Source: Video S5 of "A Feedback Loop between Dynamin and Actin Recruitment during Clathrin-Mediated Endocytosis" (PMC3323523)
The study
The authors use live TIRF microscopy of NIH-3T3 mouse fibroblasts to examine how dynamin, actin and N-BAR proteins are recruited to sites where clathrin-coated vesicles pinch off, and whether they depend on one another.

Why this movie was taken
It is part of the drug experiments, in which one cell is imaged before, during and after local perfusion with latrunculin-B (2.5 µM), which disrupts actin filaments. Left panel, labelled TfR7: transferrin receptor tagged with pH-sensitive pHluorin, imaged at pH 7.4; bright spots mark clathrin-coated structures. Right panel, labelled Endo2: the N-BAR protein endophilin2 tagged with mCherry, same cell. The bath alternates between pH 7.4 and 5.5. The printed clock runs from 00 to 53 min. In the typical protocol, vehicle (DMSO) flows for about 13 min, latrunculin-B from about 13 to 39 min, then DMSO washout for about 13 min; exact switch times for this cell are not stated. No scale is given.

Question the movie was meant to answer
Does the distribution or behaviour of endophilin2 and of the transferrin receptor spots change when latrunculin-B is added and then removed?

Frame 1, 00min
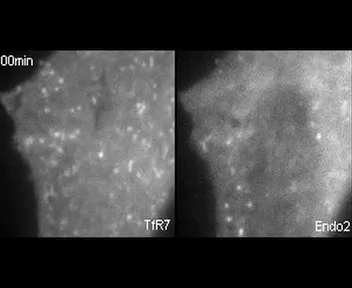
This fibroblast takes up transferrin receptor by gathering it into clathrin-coated pits on its lower membrane, then pinching the pits off as vesicles. The pHluorin-tagged receptor reports this at pH 7.4: the even haze is receptor spread through the plasma membrane, and the many bright spots are receptor concentrated in coated structures, scattered across the footprint and clustered in places near the cell edge. In the cell's normal cycle, known from other work, endophilin2 arrives late and briefly, its N-BAR domain binding the curved neck and its SH3 domain binding dynamin, which cuts the neck, while branched actin assembles around the pit. Acid pulses quench surface receptor, so vesicles already sealed from the bath stand out.

At 00 min, presumably in vehicle before drug, endophilin2 is mostly a diffuse pool with only a few discrete spots, far fewer than the receptor spots. That fits a protein visiting each pit briefly, though one frame cannot show lifetimes. The dimmer central zone of the endophilin2 pool probably marks less cytoplasm within the thin TIRF layer, perhaps under the nucleus, since receptor haze there is little reduced.

Latrunculin-B sequesters actin monomers, so filaments that turn over will be lost. The test is whether endophilin2 still finds the pits, and leaves them, without actin.

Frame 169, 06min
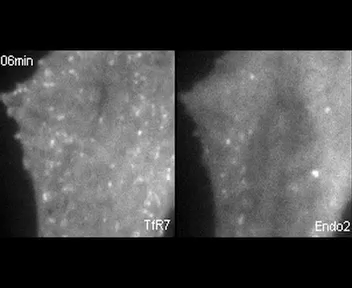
Through this interval, which the typical protocol would place before latrunculin-B, the fibroblast keeps replacing its coated structures. Receptor spots remain plentiful, but about one in five fades within any minute while others appear, as expected if pits assemble, pinch off and are replaced within a minute or two.

Endophilin2 turns over faster still: about nine sharp spots stand over a steady diffuse pool at any moment, and most last only some 20 seconds, nine in ten under about 45. This supports the earlier idea of brief visits. Spots recur in the patch just inside the left margin, where receptor spots also cluster. Since single visits there are short, pits probably form repeatedly in that neighbourhood, or a few long-lived receptor patches call in endophilin2 again and again. The single strong endophilin2 spot at 06 min is within this flicker.

The receptor haze dims around 4–5 min and then recovers, so it is not lasting receptor loss. By 06 min the left margin looks slightly more ragged, with small bumps, probably ordinary actin-driven edge activity, though the actual switch time is unknown.

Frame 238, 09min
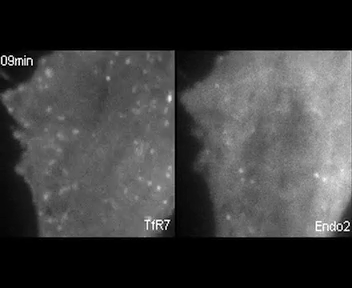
The fibroblast is still turning over coated structures, and its edge is now clearly remodelling. The left margin just below the pointed corner has drawn inward, while the stretch below it has pushed out as blunt lobes. Endophilin2's diffuse pool fills these lobes, so they contain cytoplasm. Local advance beside retraction fits working actin, probably before the drug, although edge shape alone cannot exclude an early latrunculin effect.

Endophilin2 argues against such an effect: its few spots keep changing place from one view to the next, with no build-up of lasting ones, so the protein is still binding and leaving. Its dark central zone becomes paler and patchier, probably because the lower membrane or the cytoplasm above it has shifted within the TIRF layer.

Receptor haze drops late, around 09 min, and weaker spots become harder to see. A similar dip reversed earlier, and incomplete return to pH 7.4 or a focus change could cause it, so this is not yet evidence of fewer pits or receptor loss.

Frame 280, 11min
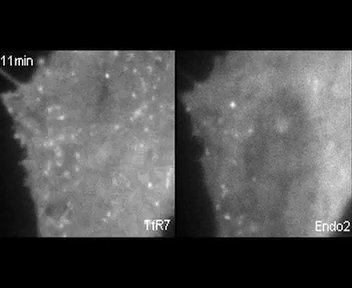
The fibroblast has pulled in the blunt lobes along its left margin, leaving a row of short spikes. Receptor and the endophilin2 pool retreat together, so this is real edge withdrawal. The spikes are probably membrane still held at small adhesions. Ordinary protrusion-retraction cycling explains this, but an early loss of edge actin would look similar, and drug onset is not known here.

Coated pits still give no sign of a drug effect. Receptor haze and weak spots have recovered, so the 09 min dip was not lasting receptor loss. Most endophilin2 spots still come and go; one on the far side of the dark zone recurs in nearly the same place for about a minute, then is absent by 11 min, either a longer visit or repeated pits at one site.

The dark endophilin2 zone, patchy at 09 min, is again a clear oval with a brighter patch inside. That favours a nucleus excluding cytoplasm, the patch probably being a pocket of cytoplasm beneath it.

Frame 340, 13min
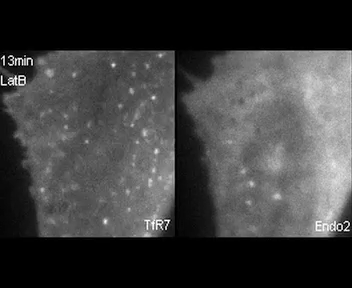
Latrunculin-B now enters the bath: the LatB label first appears at 13 min. The lobes, withdrawal and spikes of the earlier notes therefore came before drug, which settles the doubt about onset in favour of ordinary edge cycling. The spiky margin hardly moves here, so visible actin loss has not yet reshaped the cell.

Endophilin2 still reaches and leaves its sites in these first moments. A bright spot near the opposite edge vanishes by 13 min, while a small group collects beside the dark zone; two of its members persist briefly and others are new. This is too early to call a drug response, since filaments must turn over before monomer sequestration depletes them. The pale pocket in the dark zone shifts and broadens, but began doing so before the label.

Receptor haze falls abruptly at the end and fewer weak spots show. The endophilin2 pool does not dim, so membrane lifting is unlikely; incomplete return to pH 7.4 probably explains it.

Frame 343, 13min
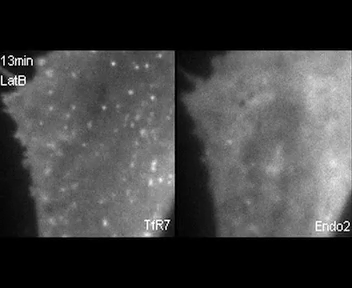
Within the first half-minute or so of latrunculin-B, endophilin2 lets go of most of the group that had gathered beside the dark zone. Its brightest members vanish together within seconds, one lingers faintly, and a separate spot nearer the spiky margin persists. About two sharp spots remain, where five stood just before. The cluster was therefore not the start of lasting accumulation. Similar lows occurred before drug, so this may be ordinary flicker, but a simultaneous loss just as drug arrives could also be the first effect on pits. Actin is not labelled here, so the two cannot be told apart yet.

Receptor spots mostly stay where they were, as expected over so short a step, with a few fading. The receptor haze has partly recovered, and weak spots with it, which supports the pH explanation for the preceding dip.

The spikes along the margin stay in place, so the cell's hold on its substrate has not visibly changed. The cytoplasmic pocket within the dark zone narrows, continuing a shift that began before drug.

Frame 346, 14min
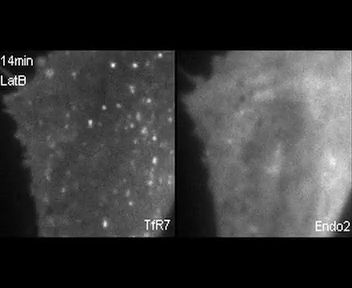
Well under a minute into latrunculin-B, the fibroblast shows little change in its coated structures over this brief step. Next to the far edge and over the central zone some receptor spots stand out more strongly, and almost none is lost. That is too short a time to show turnover or stalling.

The receptor haze and weak spots, especially near the spiky margin, dim again while the endophilin2 pool holds. As before, pH is the likelier cause than receptor loss. If the bath is still partly acidic, the bright compact spots that now stand out could be vesicles already sealed from it.

Endophilin2 remains down to about two sharp spots: one inside the margin lingers faintly and a lower one has gone. It is not accumulating. It reached such lows briefly before drug, but now a second view in a row is low with no new visits, so recruitment may be starting to fail. The receptor haze had dipped before drug without clearing endophilin2, so the pH change alone is an unlikely reason. Broad patches brighten above the dark zone without matching receptor spots; they are probably cytoplasm nearer the substrate rather than endophilin2 on pits. The spikes hold, so adhesion has not visibly failed.

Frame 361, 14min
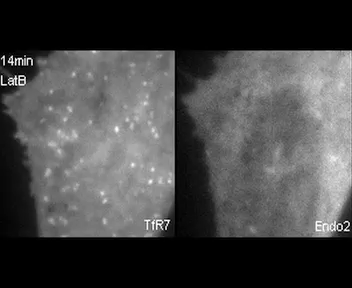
In the second minute of latrunculin-B, endophilin2 stops visiting coated structures: its last sharp spots fade and from about 45 seconds after the drug label essentially none is seen. Before drug no view was without one, and about seven were usual. The receptor spots meanwhile stay bright and sharp, so focus does not explain the loss, and earlier pH dips left endophilin2 spots in place. The likeliest cause is fast loss of the small actin networks at pits, which would turn over sooner than stress fibres or adhesions, though actin is not labelled here.

Surface receptor comes back strongly. The haze brightens progressively and receptor spots near the spiky margin reappear with it, so the preceding dip was not receptor loss; return towards pH 7.4 is the likely cause. Endophilin2 does not gather at the returning marginal spots. Several bright receptor spots over the upper cell fade, while a short row beside the far edge brightens and stays.

The endophilin2 pool dims slightly and its patches above the dark zone disperse, probably as cytoplasm moves. Two soft signals, one low in the cell and one near the far edge, persist throughout and are probably thick cytoplasm. The spikes hold, so pit recruitment fails before adhesion visibly changes.

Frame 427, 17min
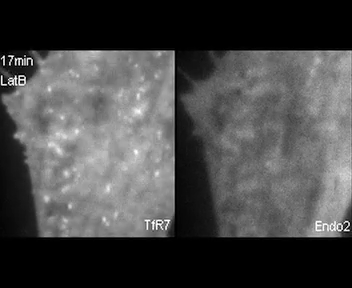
About two to four minutes into latrunculin-B, the fibroblast begins to lose its even contact with the substrate, a change that plausibly reflects loss of cortical actin and follows the earlier loss of endophilin2 visits. Beside the pointed corner, where one thread already stood before drug, the edge draws back further and a second thread appears, probably another retraction fibre anchored at an adhesion, while several spikes on the lower margin shrink or disappear. The far lower edge instead creeps slightly outward, so the cell is not simply shrinking.

Underneath, the clear endophilin2 oval breaks into mottled patches and a dark streak, mostly from 16 min. A dark patch near the corner appears in both receptor and endophilin2, suggesting locally raised membrane. A weakening cortex would allow this, though actin is not labelled and the cell also reshaped before drug.

Coated structures remain plentiful, but some spots now look broader and bunched, especially in the upper body, and those inside the left margin hardly turn over. Blur from uneven height or focus could mimic clustering, though not persistence.

Endophilin2 visits stay rare, about one sharp spot per view. The soft far-edge signal fades, and a bright spot above it lasts some 45 seconds to a minute before vanishing, so an occasional site still recruits and releases the protein.

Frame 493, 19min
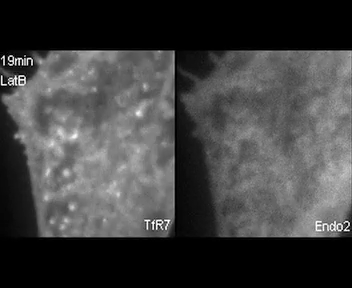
About four to six minutes into latrunculin-B, the fibroblast's lower membrane becomes increasingly uneven, strengthening the case for a weakening actin cortex. The receptor haze breaks into islands, and dark patches in the upper body widen steadily and join into a band. The one near the pointed corner is also dark for endophilin2, favouring membrane raised out of the TIRF layer over receptor loss. The outer edge and most remaining spikes hold, so adhesions there have not let go.

Coated structures now turn over clearly more slowly: about one receptor spot in twelve fades within a minute, against one in five before drug. Those near the left margin and a bright cluster just above them keep their places throughout. Some small spots across the middle and far side do fade, which could mean pits finishing or simply lifted membrane. The broad far-side bunch shrinks to one compact spot.

Endophilin2 shows no clear spots on these persisting structures, so it is not visibly trapped there. Its dark streak and the sharp border of its bright far-edge region blur as the pool evens out, probably as cytoplasm redistributes.

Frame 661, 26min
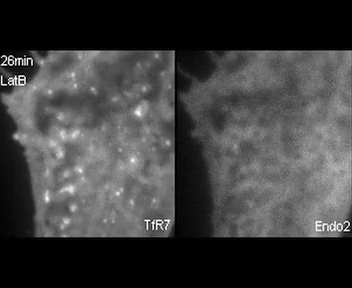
About six to thirteen minutes into latrunculin-B, most of the fibroblast's coated structures have stopped turning over normally. Only about one receptor spot in twenty-five now fades within a minute, against one in five before drug. The slowing reaches the far side, but it is strongest inside the left margin, where the bright groups there and below the dark band hold nearly the same places throughout. From 21 min a row of spots there joins into a short bar that stays. Without actin, pits probably stall or bud repeatedly from shared patches, since persistence of a spot does not show whether vesicles still seal.

New pits can still form: compact receptor spots appear across the middle and far side by 25–26 min. The earlier thinning there was therefore not lasting pit loss.

Endophilin2 does not accumulate on the persisting groups. Sharp spots average fewer than one per view, a faint one beside the groups at 26 min among them, where about seven were usual before drug. That favours reduced recruitment over trapping. In epsin-deficient fibroblasts, pits stalled at a shallow stage likewise leave endophilin2 diffuse rather than punctate (PMC4161027), so these pits may also stop before forming a neck.

The dark band remains in both signals, supporting raised membrane, while the remaining spikes and corner threads stay anchored.

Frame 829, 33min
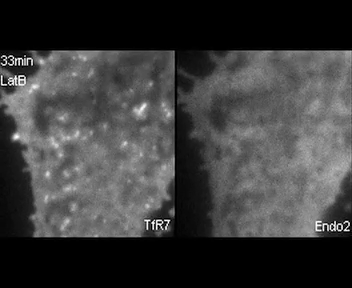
Some thirteen to twenty minutes into latrunculin-B, the fibroblast's hold at its far lower edge gives way. That margin, barely in view before, pulls inward mainly from 31 to 33 min, in both receptor and endophilin2, so the cell body itself withdraws. Lost actin support, with residual tension pulling on weakened adhesions, probably explains it. The left margin stays in place but grows small bumps and short threads.

The receptor groups inside that margin and below the dark band still persist, though the bar breaks into separate spots, so they are patches that rearrange rather than frozen pits. The bright far-side group likewise disperses around 29 min and is bunched again by 33 min. Compact spots elsewhere appear at 27–29 min, then many fade, so some turnover continues.

Endophilin2 still forms no sharp spots, supporting weak recruitment over trapping. By 33 min two soft patches overlie far-side receptor groups; modest binding is possible, but membrane or cytoplasm nearer the substrate could raise both signals.

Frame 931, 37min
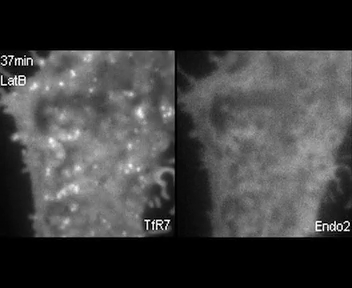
Some twenty to twenty-four minutes into latrunculin-B, the fibroblast keeps withdrawing its far lower edge, now leaving membrane behind. From about 35 min short fingers and a curved hook remain outside the receding body. Receptor marks them clearly but the endophilin2 pool only faintly, as expected of thin, membrane-rich retraction fibres holding little cytoplasm. They are probably pinned at surviving adhesions while the weakened cortex behind collapses inward. The left margin barely moves.

Coated structures increasingly gather. Inside the left margin the separated spots join again into a bar, and the groups below the dark band persist. Near the retracting edge a tight new clump appears by 37 min and quickly separates into several spots, so pits still form, close together. Small spots also return in the upper body, though softer focus around 34–35 min may have hidden some.

Endophilin2 still forms no sharp spots. Its soft far-side patches fade while the receptor groups beneath stay bright, which weakens the suggestion of binding there and favours shifting cytoplasm.

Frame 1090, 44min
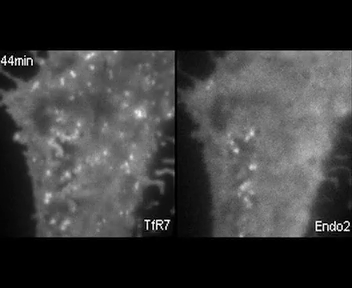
As latrunculin-B leaves (its label last shows at 43 min), endophilin2 gathers sharply and at once on coated structures. From the two or three faint spots usual under drug, the number trebles within about ten seconds of the label going and reaches some sixteen within a minute, first below the dark band and then further down. Most coincide with receptor structures: the curved row below the dark band, a compact spot beneath it, and weaker or fragmented receptor signal where the left bar has broken up. Other bright receptor groups, including the far-side bunch, stay bare. Sharper focus may help, but receptor spots were resolvable earlier when endophilin2 spots were not.

This favours suppressed recruitment over trapping during the drug. Probably freed monomers let actin reassemble at waiting pits, deepening their necks so that endophilin2 binds together at many. Actin is unlabelled, and whether these pits now sever cannot be seen.

The dark band begins to fade in both signals, so the membrane is probably settling back toward the substrate. The far lower edge has kept withdrawing up to this point, leaving anchored retraction fibres, so pits respond before whole-cell shape does.

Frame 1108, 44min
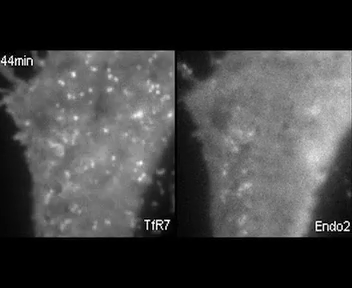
With latrunculin-B gone, endophilin2 is now letting go of the pits it had gathered on, in sequence rather than all together. Within this clock minute the compact spot and much of the lower group fade first, the pair below the dark band lasts longer and then dims, and fainter new spots appear nearby. The receptor row beneath also breaks up and weakens. This fits a backlog of stalled pits probably finishing as actin regrows, though neither severing nor actin is visible. Elsewhere compact receptor spots appear across the upper body, pointing to resumed turnover.

Cell shape now starts to recover. The far edge fills its notch and straightens, advancing over the bases of its retraction fibres, whose hook and fingers shrink to fragments. Renewed actin-driven protrusion is the likely cause. Endophilin2's pool brightens broadly behind that edge, mostly without matching sharp spots, so cytoplasm is probably entering or settling there; a soft patch over the far-side receptor bunch could include some binding. The dark band is nearly gone, as expected if the membrane is flattening.

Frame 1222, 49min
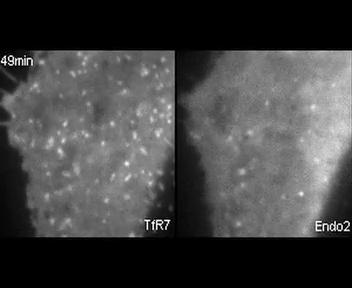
About five minutes into washout, the fibroblast returns endophilin2 to brief, scattered visits at about its pre-drug level. The burst inside the left margin subsides to some six sharp spots through 45–46 min, then the number climbs again to ten or so by 48–49 min, still mostly on that side. Most visits again last about 20 seconds, though a few sites are used for a minute or more. By 48–49 min sharp spots also appear on the far side, where pits had stayed mostly bare. The brightest coincides with a compact receptor spot, so this is probably recruitment at a pit. A soft far-side patch has also resolved into a compact spot over receptor, so it probably included some binding. Sharper focus may exaggerate the contrast, but it cannot explain the changing positions.

Receptor clumps and the left bar have given way to discrete, widely spread spots, about one in five of which fades within a minute, as before drug. This is expected if regrowing actin lets pits finish and form separately. Actin and scission remain unseen.

The far edge straightens by 47 min and keeps advancing over its old fibres. Below the pointed corner, the left margin fills out into a rounded lobe from about 48 min, so protrusion has resumed there too. Threads at the corner remain anchored.

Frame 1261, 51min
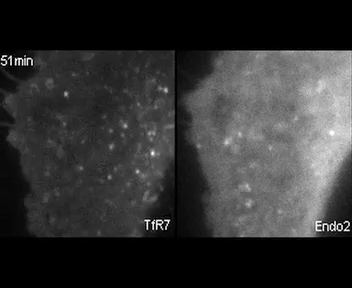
About seven minutes into washout, the fibroblast keeps recruiting endophilin2 in brief, scattered visits, so the recovered cycle holds. The bright far-side spot fades around 50 min, another flares just above and is gone within a view or so, and by 51 min a third stands lower down, close to a bright receptor spot. Inside the left margin a small chain of spots forms and reshuffles, so pits probably still form repeatedly there without the lasting clumps seen under drug.

Surface receptor signal falls sharply at 50 min and further by 51, while the endophilin2 pool holds or brightens slightly. Membrane lifting would dim both, so acidification or incomplete return to pH 7.4 is the likelier cause. Some compact receptor spots that remain bright could be vesicles sealed from the acid, but this cannot be proved here. Several left-side endophilin2 spots now lack clear receptor signal, perhaps because those pits remain open to the bath.

The left margin and far edge hold or creep slightly outward, consistent with continued actin recovery.

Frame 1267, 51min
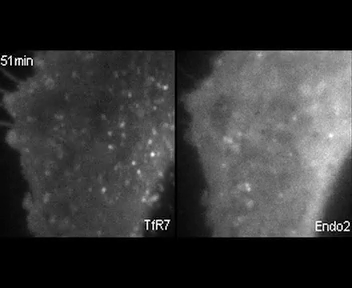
The fibroblast keeps clearing and replacing coated structures singly during washout, fast enough to see within one clock minute. A bright receptor spot over the upper body fades and is gone. It may be a sealed vesicle moving inward or acidifying, though a disassembling pit would look alike. New compact spots appear lower in the body and toward the far side, while the brightest far-side spot stays. The curved receptor structure at the far edge resolves into smaller spots.

Endophilin2 continues its short visits: the far-side spot dims but remains, over a small receptor group that rearranges beneath it and not on the brightest receptor spot nearby. The left-side chain softens, one lower spot fades as its neighbour holds, and a new spot shows near the top.

Receptor haze partly returns, supporting the pH explanation for the dip. The lower endophilin2 spots still lack clear receptor, so acid quenching alone may not explain them; they could be receptor-poor pits. The edges barely move.

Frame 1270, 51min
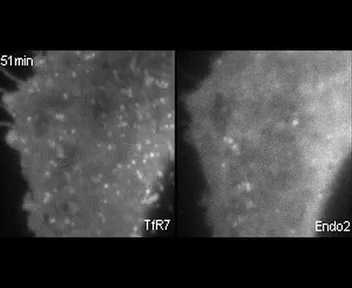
The fibroblast's surface receptor becomes visible again within this clock minute. Its haze and many weaker coated structures, especially inside the left margin, brighten together while the endophilin2 pool hardly changes. This again favours return towards pH 7.4 over a wave of new pits. Several compact receptor spots that stood out during the dim phase, in the mid-body, now fade even though the haze has risen. Some were probably sealed vesicles moving inward or acidifying, though scission is not directly shown.

Endophilin2 keeps making brief visits. The bright far-side spot disappears, and a faint spot nearer the cell centre sharpens, roughly beside one of the fading receptor structures. The left-side chain persists, and receptor spots now lie near its upper members. That weakens my receptor-poor suggestion for those sites, since quenching probably hid their receptor; the lower ones still show little. The edges hold, so the recovered shape is stable.

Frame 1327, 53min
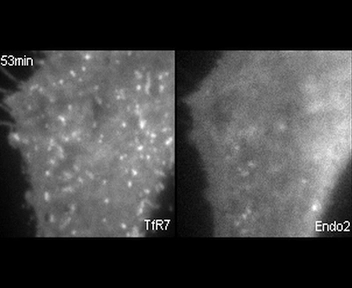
By the end of washout the fibroblast is again running its uptake cycle at many separate sites, much as before drug. As surface receptor brightens, compact coated structures stand out across the whole footprint. Most appear or fade between views, although a far-side clump builds around 52 min and then narrows, so some local bunching remains.

Endophilin2 still visits briefly. The bright far-side spot vanishes within the first view, the left-side chain fades and is replaced by other spots, and a new bright one appears at the far lower edge over a receptor structure. Receptor spots now lie near the lower left endophilin2 spots too, so my receptor-poor suggestion looks unlikely.

The lower left margin draws in slightly in both signals, its lobe shrinks, and threads remain at the corner. This is probably ordinary edge cycling.

Overall, endophilin2 spots became scarce under latrunculin-B and returned on washout, suggesting that actin promotes its recruitment here; one cell cannot establish that.

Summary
This fibroblast gathers transferrin receptor into clathrin-coated pits on its lower membrane. Endophilin2, a curvature-binding protein, visits them from a diffuse pool, mostly for about 20 seconds. From 00 to 13 min, about one receptor spot in five faded within any minute, some seven sharp endophilin2 spots stood at once, and the edge advanced and retracted.

Latrunculin-B was labelled from 13 to 43 min. Endophilin2 visits failed first: within about 45 seconds almost no sharp spot remained, while receptor spots stayed. From 16–19 min the lower membrane became uneven, with a dark band in both signals, probably membrane lifted as the actin cortex weakened. Receptor turnover slowed, and by 26 min only about one spot in twenty-five faded within a minute, with groups inside the left margin persisting and merging. From 31 min the far lower edge withdrew, leaving retraction fibres.

Within seconds of the drug label going, endophilin2 gathered on many left-side receptor structures, then left them in sequence. The dark band faded and the far edge re-advanced. By 49–53 min receptor spots were again mostly separate and endophilin2 visits mostly brief. Actin and vesicle scission were never directly visible.

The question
Yes, in this cell: both proteins changed reversibly. Receptor spots bunched and persisted under latrunculin-B (26, 37 min), then separated and turned over at their earlier rate (49–53 min). Sharp endophilin2 spots fell from about seven per view to about one (compare 00 with 14 and 26 min) and returned to about nine after washout (44, 53 min), which favours actin promoting recruitment over trapping endophilin2 at stalled pits. Limits remain: uneven membrane height and focus could hide faint spots later in the drug, although the loss came before the membrane became uneven, and receptor persistence does not show whether scission stopped. Recovery argues against bleaching alone. Changes in receptor haze mostly follow the bath pH, and earlier and later pH dips did not clear endophilin2. Receptor spots also persisted under the drug in the study's companion cells with dynamin1 or GAK, whose own sharp spots declined too, but endophilin2 was seen in one cell only.

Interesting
1. Endophilin2 returned as a burst on washout, at left-side groups first, while the bright far-side bunch had no sharp spots (44 min). Stalled pits may have been waiting for actin; in epsin-deficient fibroblasts, pits stalled early also lack punctate endophilin2 (PMC4161027). Confident of the burst, unsure of the cause. Test: image actin, dynamin and endophilin2 together at seconds-scale intervals during washout, with pH pulses to score scission.

2. Endophilin2 spots favoured the same left-side region before drug and after washout (about 5 to 2 and 7 to 2 against the rest of the cell), although receptor spots were, if anything, more numerous elsewhere. Receptor spots there also lived longer even before drug. Local actin or lipid composition might license recruitment. Fairly sure of the bias in this cell. Test: map spots per pit in many cells with actin and PI(4,5)P2 reporters.

3. The drug acted in sequence: endophilin2 loss within a minute, membrane unevenness and slowed receptor turnover after two to six minutes, far-edge withdrawal after about eighteen. Pit actin may be lost first, then the cortex, then the hold of adhesions. Sure of the order, unsure of the causes, since lifting is inferred. Test: label actin and paxillin, and measure membrane height by interference reflection.

